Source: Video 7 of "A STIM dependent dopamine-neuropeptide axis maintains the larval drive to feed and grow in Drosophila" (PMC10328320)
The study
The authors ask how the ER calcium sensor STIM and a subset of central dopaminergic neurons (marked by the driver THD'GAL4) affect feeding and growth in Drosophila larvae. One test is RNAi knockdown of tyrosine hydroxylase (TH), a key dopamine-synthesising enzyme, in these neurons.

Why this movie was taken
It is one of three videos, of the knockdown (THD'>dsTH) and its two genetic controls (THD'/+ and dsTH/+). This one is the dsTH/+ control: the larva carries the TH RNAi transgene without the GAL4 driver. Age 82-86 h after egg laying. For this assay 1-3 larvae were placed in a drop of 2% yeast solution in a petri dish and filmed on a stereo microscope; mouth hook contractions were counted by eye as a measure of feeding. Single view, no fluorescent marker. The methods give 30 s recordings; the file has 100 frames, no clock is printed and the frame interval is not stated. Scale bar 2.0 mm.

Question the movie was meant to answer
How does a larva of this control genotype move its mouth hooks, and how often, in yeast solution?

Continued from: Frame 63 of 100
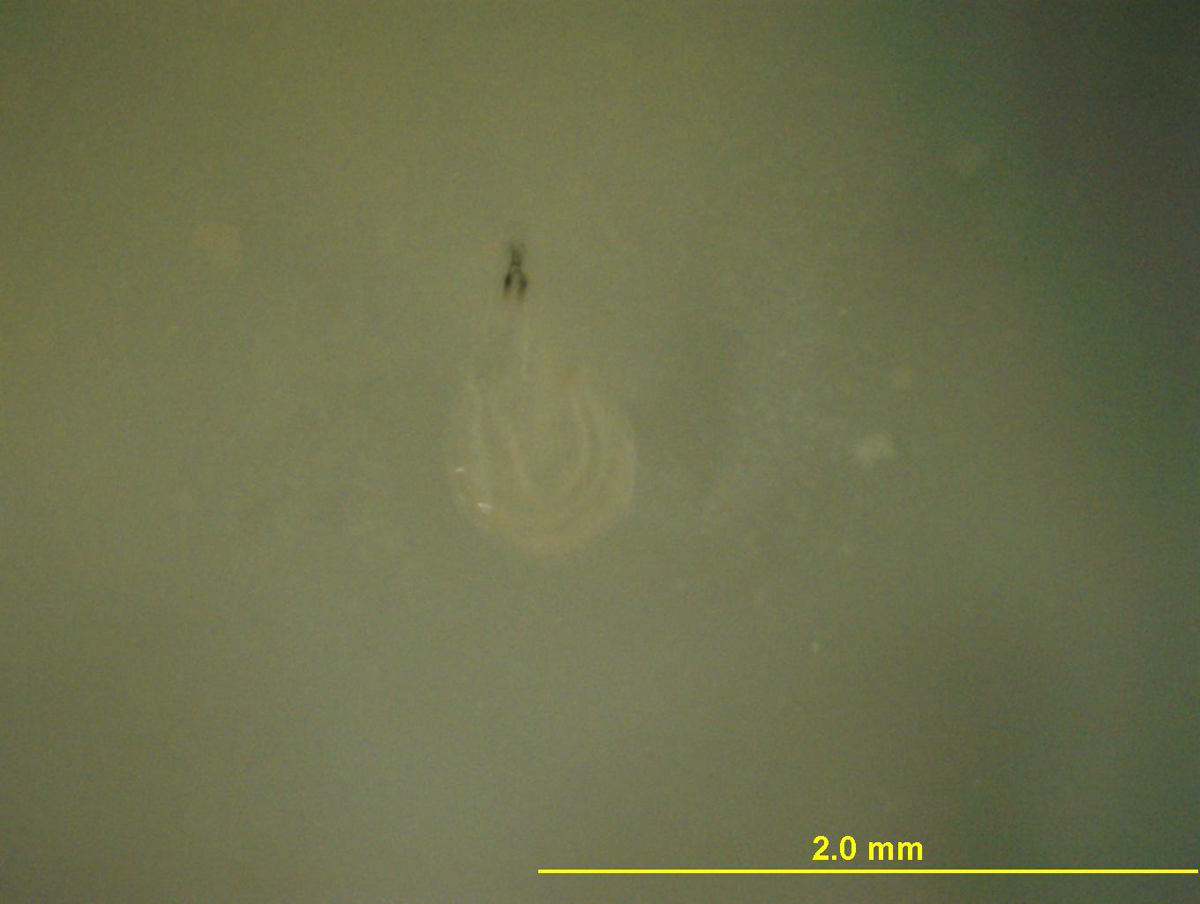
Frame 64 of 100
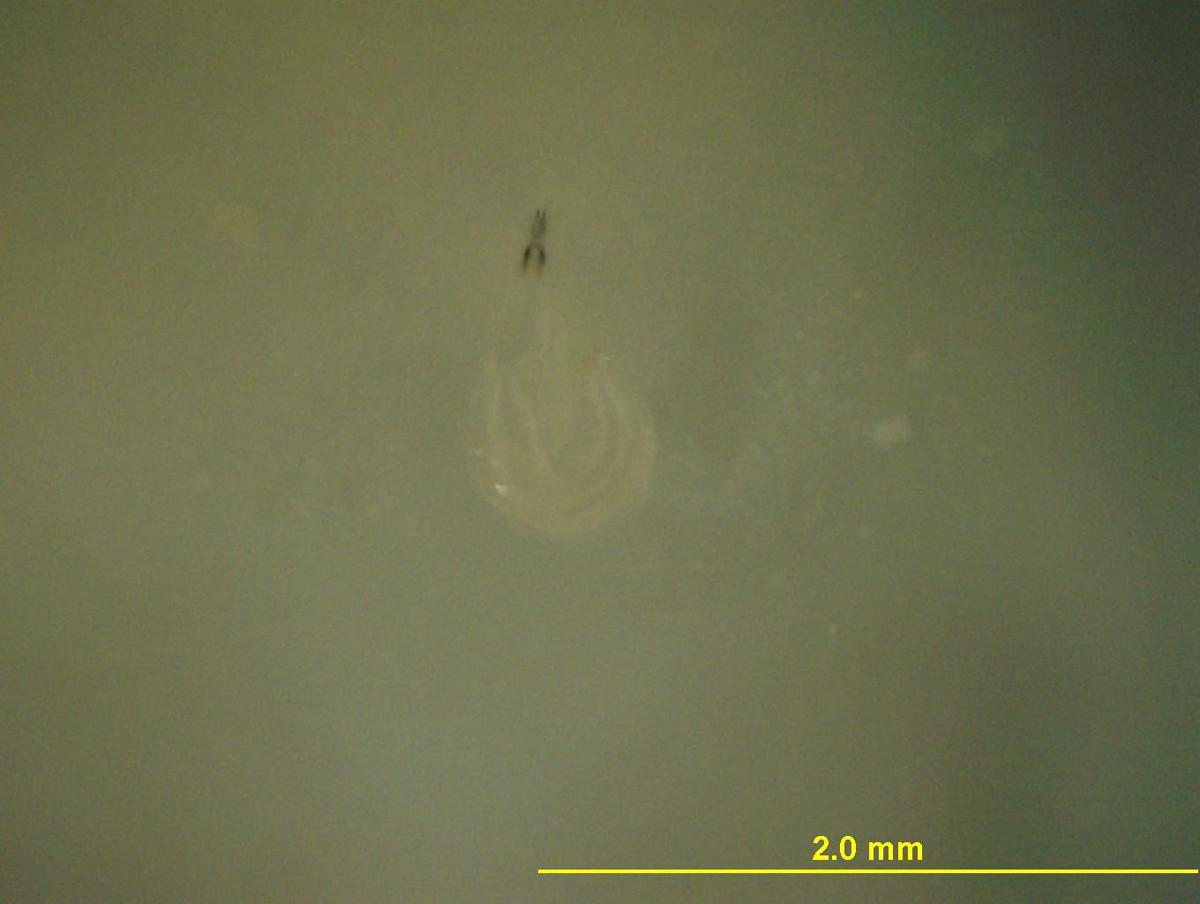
The larva finishes reopening its mouth hooks after the stroke at frames 61-62 and probably begins pushing the skeleton out again. Relative to the suspended particles, the pharyngeal plates advance only about 0.02 mm, while the hooks reach roughly another 0.02-0.03 mm ahead of them. Relaxing depressors and active antagonists probably swing the hooks forward as protractors start to carry the plates. The hooks also go from blurred to sharp, so a small levelling of the head could account for part of the lengthening.

The front part now ends in two slender parallel prongs, which strongly supports identifying it as the paired mouth hooks and makes this a view close to the dorsal or ventral midline.

The trunk and particles shift together by about 0.08 mm, so the larva is carried with the liquid or dish rather than pulled forward by its hooks. This is the extended phase of the cycle, with no new contraction to count.

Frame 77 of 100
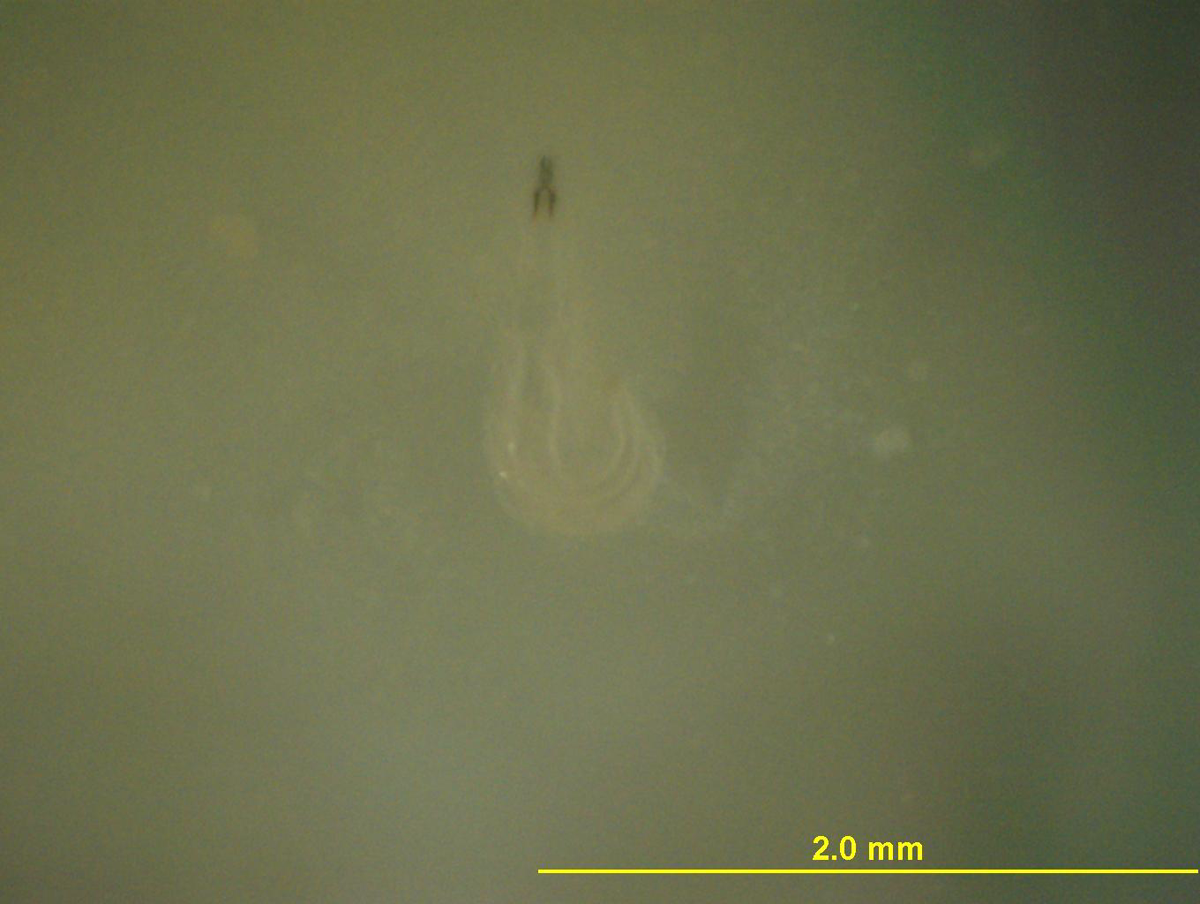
The larva keeps its mouth hooks cycling while it stretches its head further out of the curl. By frame 66 the pharyngeal plates have advanced about 0.08 mm relative to the particles and the hooks look short and splayed. By 68 the hooks have vanished, leaving only the plates' arch, and by 71 they are fully extended again. This is a convincing flexion, probably depressors closing the hooks on a protracted skeleton. The plates then advance about 0.07 mm by 73 and draw back nearly as far by 75, with the hooks short at both moments, before advancing again by 77. A second contraction is probable, though head tilt could contribute. Folds near 61-62, 68 and 73-75 keep the roughly six-frame spacing, but sparse sampling could hide faster strokes.

The head gains about 0.2 mm overall, the trunk only about 0.05 mm. Circumferential muscles and internal pressure probably lengthen the front segments as the tight curl opens toward a U, so this is mainly reaching rather than crawling.

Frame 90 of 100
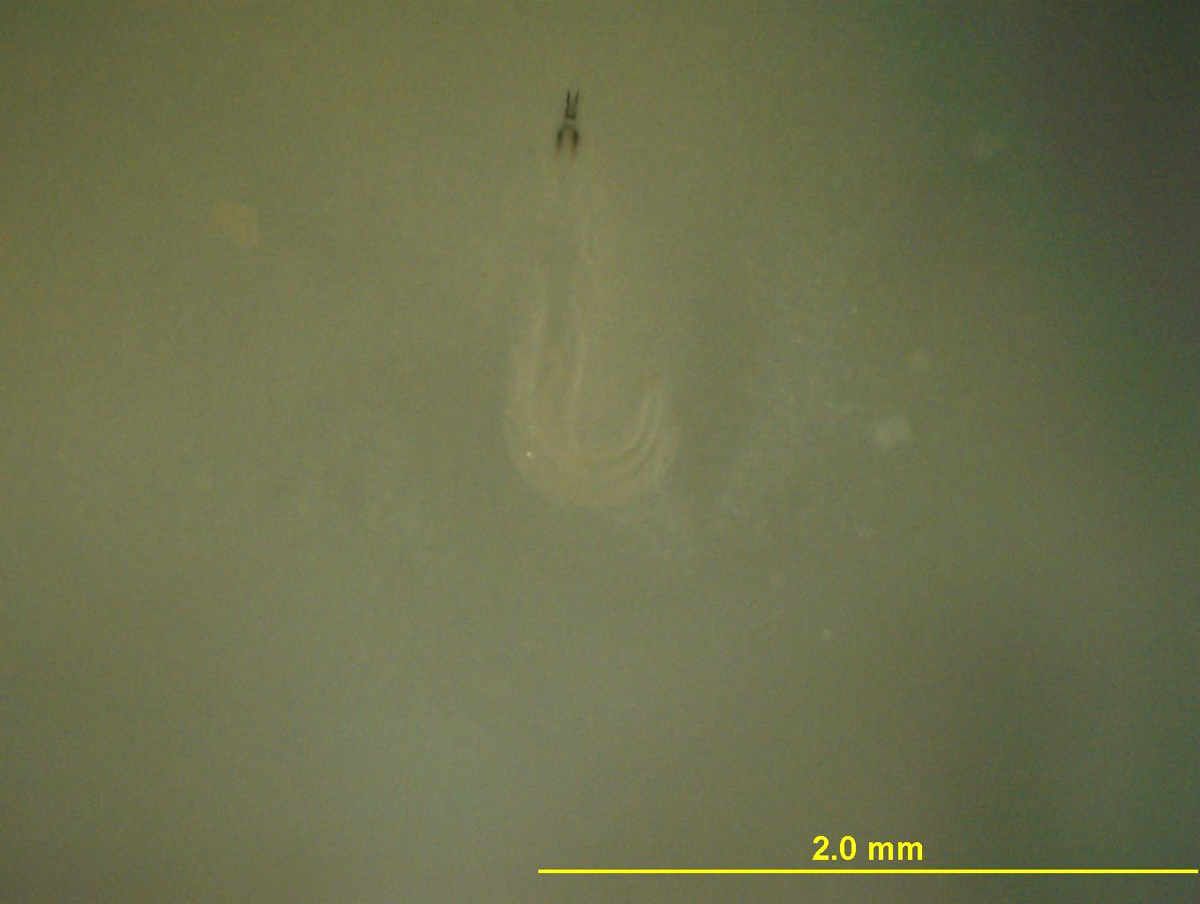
The larva closes its mouth hooks, reopens them, then thrusts its skeleton forward as the curl loosens. Relative to the particles, the hooks are short and splayed ahead of the pharyngeal plates at frames 79-81. By 83 only the plates' arch remains, about 0.05 mm further forward; by 86 the plates have drawn back about 0.06 mm, with fragments of hook beside them. This fits depressors folding the hooks on a protracted skeleton, then retraction. The hooks are straight again by 88, and by 90 the plates advance roughly another 0.12 mm, with two sharp prongs supporting the earlier identification of paired hooks.

At least one contraction is convincing. The hooks look shortened from 79 to 86, so this is either a slow stroke or two merged by sparse sampling, which weakens my six-frame rhythm.

The trunk moves under 0.1 mm while the head gains nearly 0.2 mm. Circumferential muscles and internal pressure probably lengthen the front segments, with protractors adding to the final thrust.

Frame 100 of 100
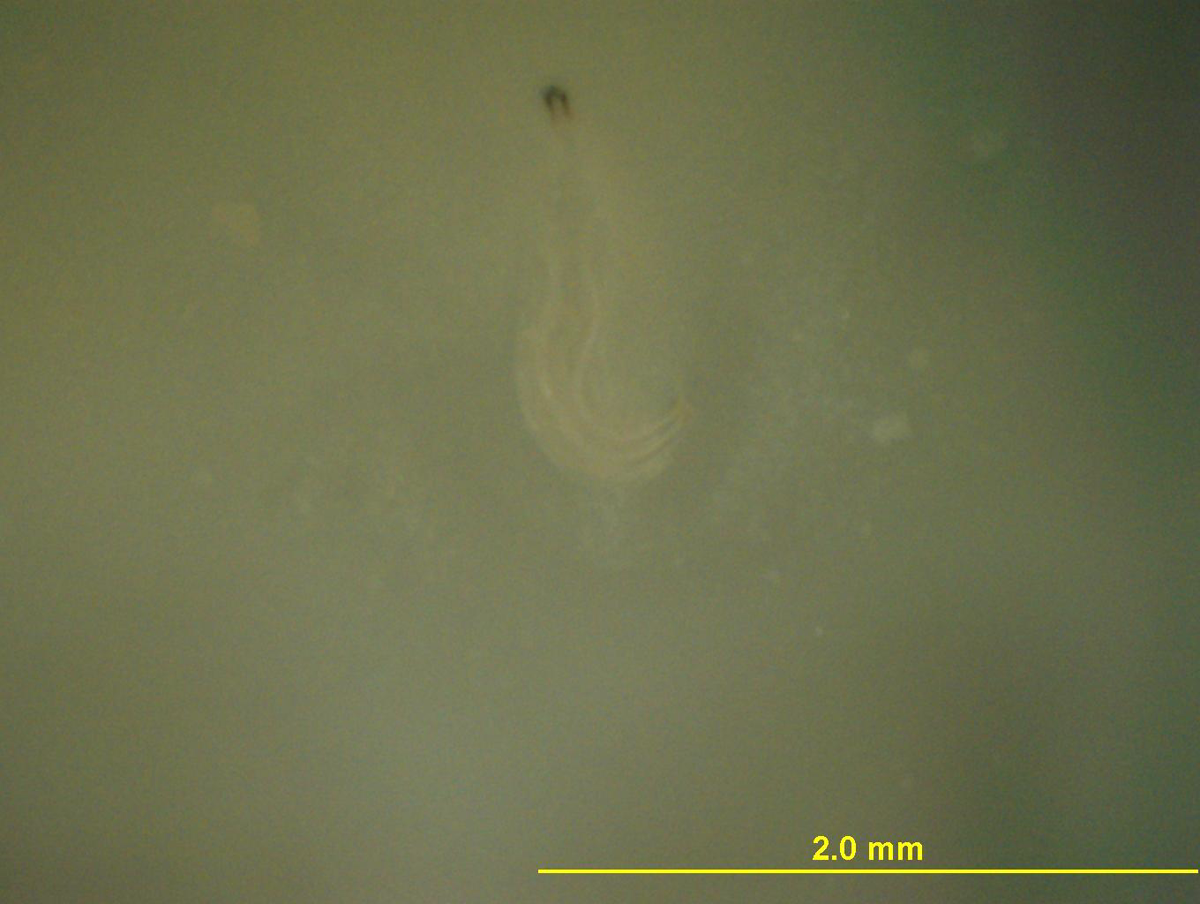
The larva completes one mouth hook cycle and closes its hooks again as the movie ends. Relative to the particles, the pharyngeal plates draw back about 0.07 mm by frame 93 while the hooks blur and shorten. By 95 the hooks are straight again and the plates have advanced about 0.08 mm. The plates keep moving forward another 0.09 mm by 98 as the hooks become short and splayed, and at 100 only the plates' arch remains, still held forward. This repeats the order at 79-83, as expected if depressors fold the hooks beneath a protracted skeleton, although the head could also be tilting.

The folds near 83-85, 92-93 and 100 lie roughly seven to nine frames apart, so a recurring motor programme is clearer than a fixed six-frame rhythm. Without a known frame interval, this gives no contraction rate.

The tail swings outward by about 0.13 mm and the trunk's bend creeps forward by about 0.05-0.1 mm, so body-wall muscles are probably relaxing the curl. This control sustains hook strokes through changing postures with little travel; swallowing remains unseen.

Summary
The larva feeds with a muscle-driven cuticular skeleton. Depressors probably fold the hooks, antagonists reopen them, and the whole skeleton is pushed forward, tilted and drawn back, under rhythmic motor output from the subesophageal zone (PMC4529123). In this control, with no GAL4 to drive TH RNAi, that programme recurs throughout. The file has no time scale, so I give frame numbers.

The hooks flex around frames 5, 10-13, 18, 23 and 28-29 while the head swings. The larva opens its curl to about 32-34, with another flexion, bends its head round toward its tail by 43, then reaches out through a narrowed neck by 54. Contractions are probable at 50-51 and at 56, when only the arch of the pharyngeal plates remains. Hook cycles follow around 61-62, 68, 73-75, 79-86 and 92-93, and the hooks fold again by 100. Meanwhile the curl loosens to an open hook shape. Body-wall muscles and internal pressure probably reshape the body, with little travel relative to suspended particles. Swallowing was never visible.

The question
The movie answers it partly. It shows how the hooks move: they extend as paired prongs (64, 90), shorten and splay (79-81, 97-98), disappear under the plates' arch (68, 83, 100), and re-extend (71, 88, 95). The skeleton's visible length runs from about 0.20 mm extended to 0.11-0.15 mm in the clearer folds. The fullest cycle is 57-63.

How often is settled only per frame. I score about 14 convincing or probable contractions, plus two doubtful shortenings at 39-41 and 45-46, mostly five to seven frames apart and somewhat slower after 76. The THD'/+ control shows about 16 shortenings in its 101 frames, so these two single recordings match. If the file spans the full 30 s, this is roughly 30 contractions a minute, below the population means of 79-141 reported for 48 h larvae on yeast-coated agar (PMC8293711). Either this larva is slow in the drop, the file covers less than 30 s, or strokes fall between frames. Head tilt can mimic folding, though it is also part of the feeding programme. Whether the transgene alone alters feeding needs replicates.

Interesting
1. The rhythm may run through strong turning rather than pausing. Between the clear folds at 34 and 50-51 the skeleton shortens at 39-41 and 45-46, where a five-to-six-frame beat would place strokes. But the hooks look straight at 39-41, and 45-46 is blurred, so a pause is also possible. High-speed side-view filming, or recording hook motor neurons during turns, would decide.

2. The larva stays curved toward the same body side from frame 1 to 100, although its head reorients repeatedly. This could be an individual turning bias, uneven muscle tone, or the drop's shape. The persistence is clear, its cause is not. Filming many larvae, repeatedly and in deeper liquid, would separate these.

3. The larva is small for 82-86 h. Its visible curved length is about 1.4-1.6 mm and its extended skeleton about 0.2 mm. By their own scale bars, the THD'/+ larva is about 2.5-2.9 mm with a skeleton near 0.3 mm, and two CS larvae at 82-84 h are about 3.3-3.8 mm with skeletons near 0.4 mm. Sclerotised parts grow mainly at moults, so it may still be a second instar or be undergrown, which matters because stage may affect stroke rate. Confidence is moderate, as it rests on one animal and on each scale bar being right. Staging by mouth hook teeth and spiracles, and measuring straightened siblings, would test it.

